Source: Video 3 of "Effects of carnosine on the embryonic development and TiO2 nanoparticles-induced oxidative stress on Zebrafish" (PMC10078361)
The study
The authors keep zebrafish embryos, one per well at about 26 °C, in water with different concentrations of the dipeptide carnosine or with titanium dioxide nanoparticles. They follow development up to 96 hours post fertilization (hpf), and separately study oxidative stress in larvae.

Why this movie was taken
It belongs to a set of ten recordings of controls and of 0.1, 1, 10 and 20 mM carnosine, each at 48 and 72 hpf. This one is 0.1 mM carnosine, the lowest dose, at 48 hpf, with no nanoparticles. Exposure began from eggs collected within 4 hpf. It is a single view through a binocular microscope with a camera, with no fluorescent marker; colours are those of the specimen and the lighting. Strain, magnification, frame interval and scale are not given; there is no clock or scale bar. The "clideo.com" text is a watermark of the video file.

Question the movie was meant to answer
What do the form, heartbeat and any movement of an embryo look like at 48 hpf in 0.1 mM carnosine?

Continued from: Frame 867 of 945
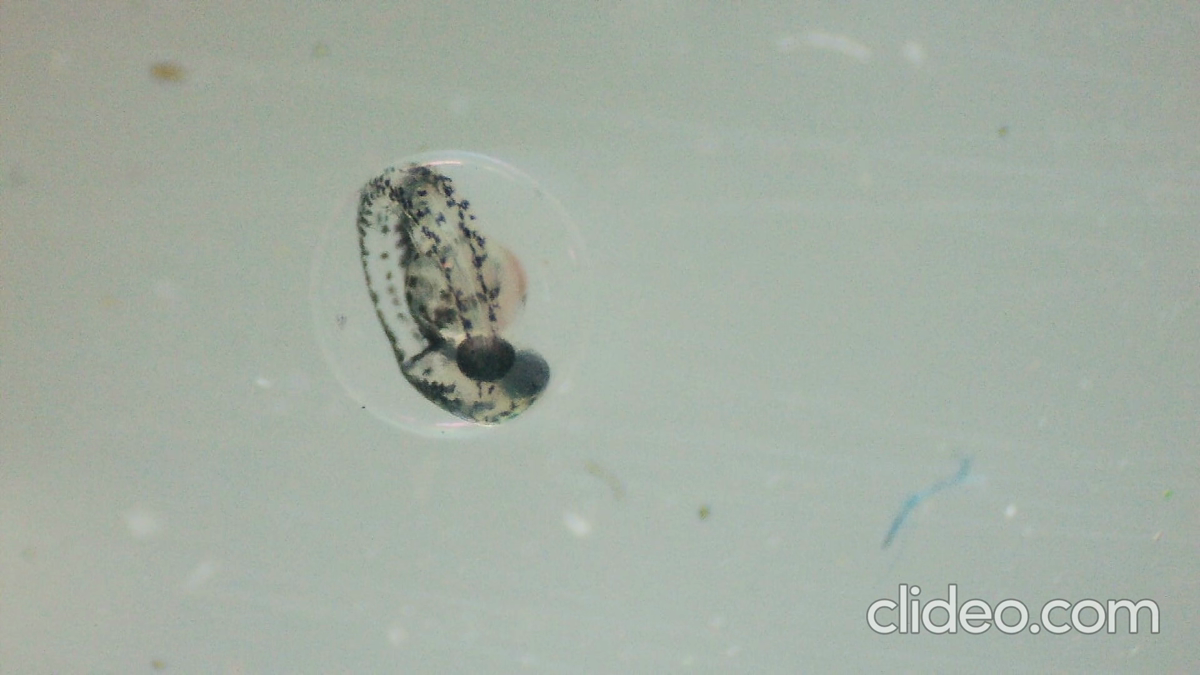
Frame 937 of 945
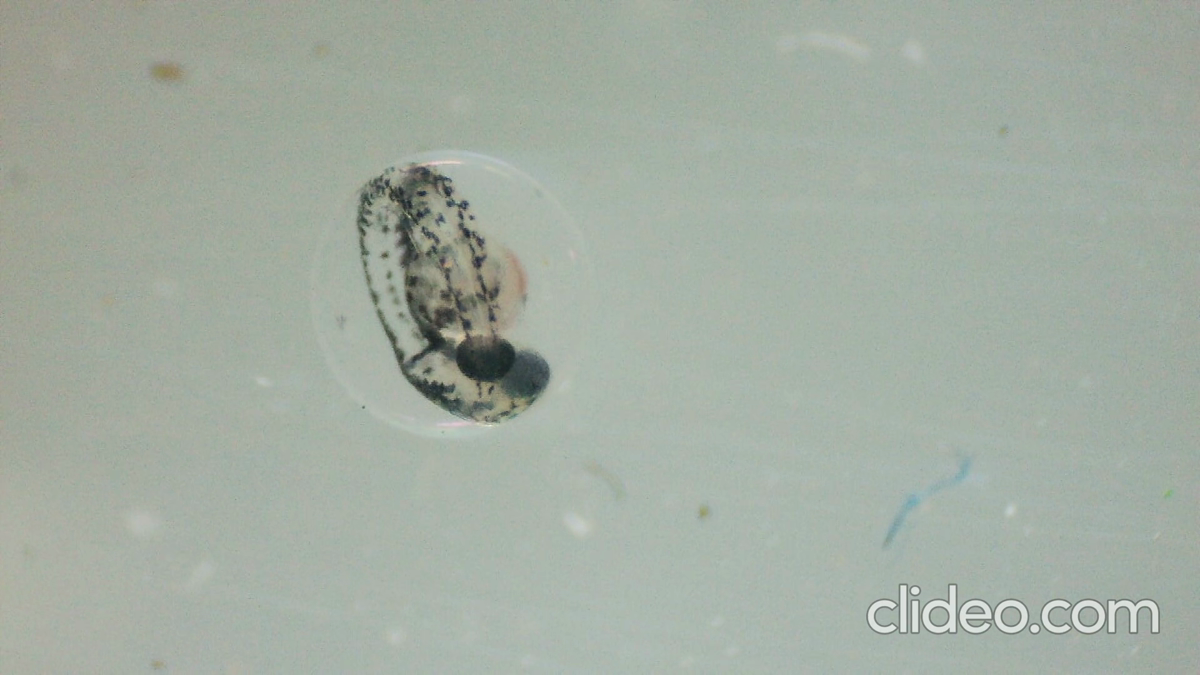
The embryo ends the recording alive and at rest, in a closed, round chorion. Its trunk, folded tail and eyes hold their posture, the probable venous blood keeps its crescent, and the heart's patches still alternate. The few pictures left fit the steady beat seen earlier but would not establish it alone. No bend or hatching is shown.

The film supports a pigmented, translucent embryo with an intact yolk, a regular heartbeat and no gross malformation. It cannot give a rate in beats per minute without the frame interval, and it shows rest without testing the ability to move.

Even this ordinary picture needs an estimate of dose. In other work, the zebrafish chorion at this age passes molecules up to a few kilodaltons (PMC10293418), so carnosine, far smaller, probably reaches the perivitelline fluid. In medaka, small dyes crossed the chorion within minutes but entered the embryo over hours (PMC3716799), and a charged dipeptide may also cross the skin slowly. An ordinary-looking embryo at 0.1 mM could therefore mean that carnosine is harmless or that little entered.

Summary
A two-day zebrafish embryo lives on its yolk inside a chorion, through which water, oxygen and small solutes exchange. In normal embryos of this age, a two-chambered heart drives blood through the body and over the yolk, while spinal circuits produce occasional bends.

From frame 1 this embryo has darkly pigmented eyes, rows of melanin-filled melanophores, translucent tissue and a tail folded back over the yolk toward the head. Its heart beats, seen as two neighbouring patches between the eyes and the yolk's blood crescent that redden and pale out of step. The beat is clear from frame 1 to about 400, once every six frames or so. Later the recording renews its picture only every five to ten frames; the patches seem to slow and then stand still around frames 513 to 629 because pictures then arrive about once per beat, and the swings after that fit the same pace. The body keeps one posture to the end, with no bend, turn or hatching in the pictures examined. The reddish crescent, probably venous blood, holds its place and strength without a trend. The yolk and clear tissue show no acute deterioration.

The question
The movie answers most of the question. Form is clear in every frame, for example 1, 391 and 937: the embryo is pigmented and translucent, with an intact-looking yolk and no gross malformation, although folding could hide mild curvature or oedema. Heartbeat is present and regular (frames 1 to 391 are the best evidence). Its rate in beats per minute cannot be given, because the frame interval is unknown, and the count of six frames per beat rests on every second frame, so a faster beat of about three frames is not strictly excluded. For movement, the embryo rests throughout; a very brief twitch between pictures could be missed, and ability to move was not tested. The untreated embryo filmed at 48 hpf in the same study is also in its chorion, pigmented, with a beating heart. One embryo each, filmed differently, cannot show an effect of 0.1 mM carnosine or its absence.

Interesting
The reddish crescent leads to the beating heart but does not pulse clearly with it. It is probably a common cardinal vein, whose width and continuous inflow damp the pulse. With a working heart beside it, flow is more likely than pooled blood, with moderate confidence. High-speed imaging of red cells, or a gata1 reporter line, would decide.

The two heart patches fill out of step. They are probably atrium and ventricle working in sequence, with moderate confidence, though one chamber rocking to and fro could look similar. A myocardial reporter filmed at a known, faster frame rate would separate the chambers and give the rate. In one study, untreated embryos at 48 hpf and 27 °C averaged 137 beats per minute (PMC13262856).

One eye looks paler and greyer than the other throughout. It is probably the deeper eye, veiled by tissue and fluid, since the embryo in 1 mM carnosine at the same age also shows a paler far eye. Unequal pigmentation is unlikely but could be tested by imaging the dechorionated embryo from above.

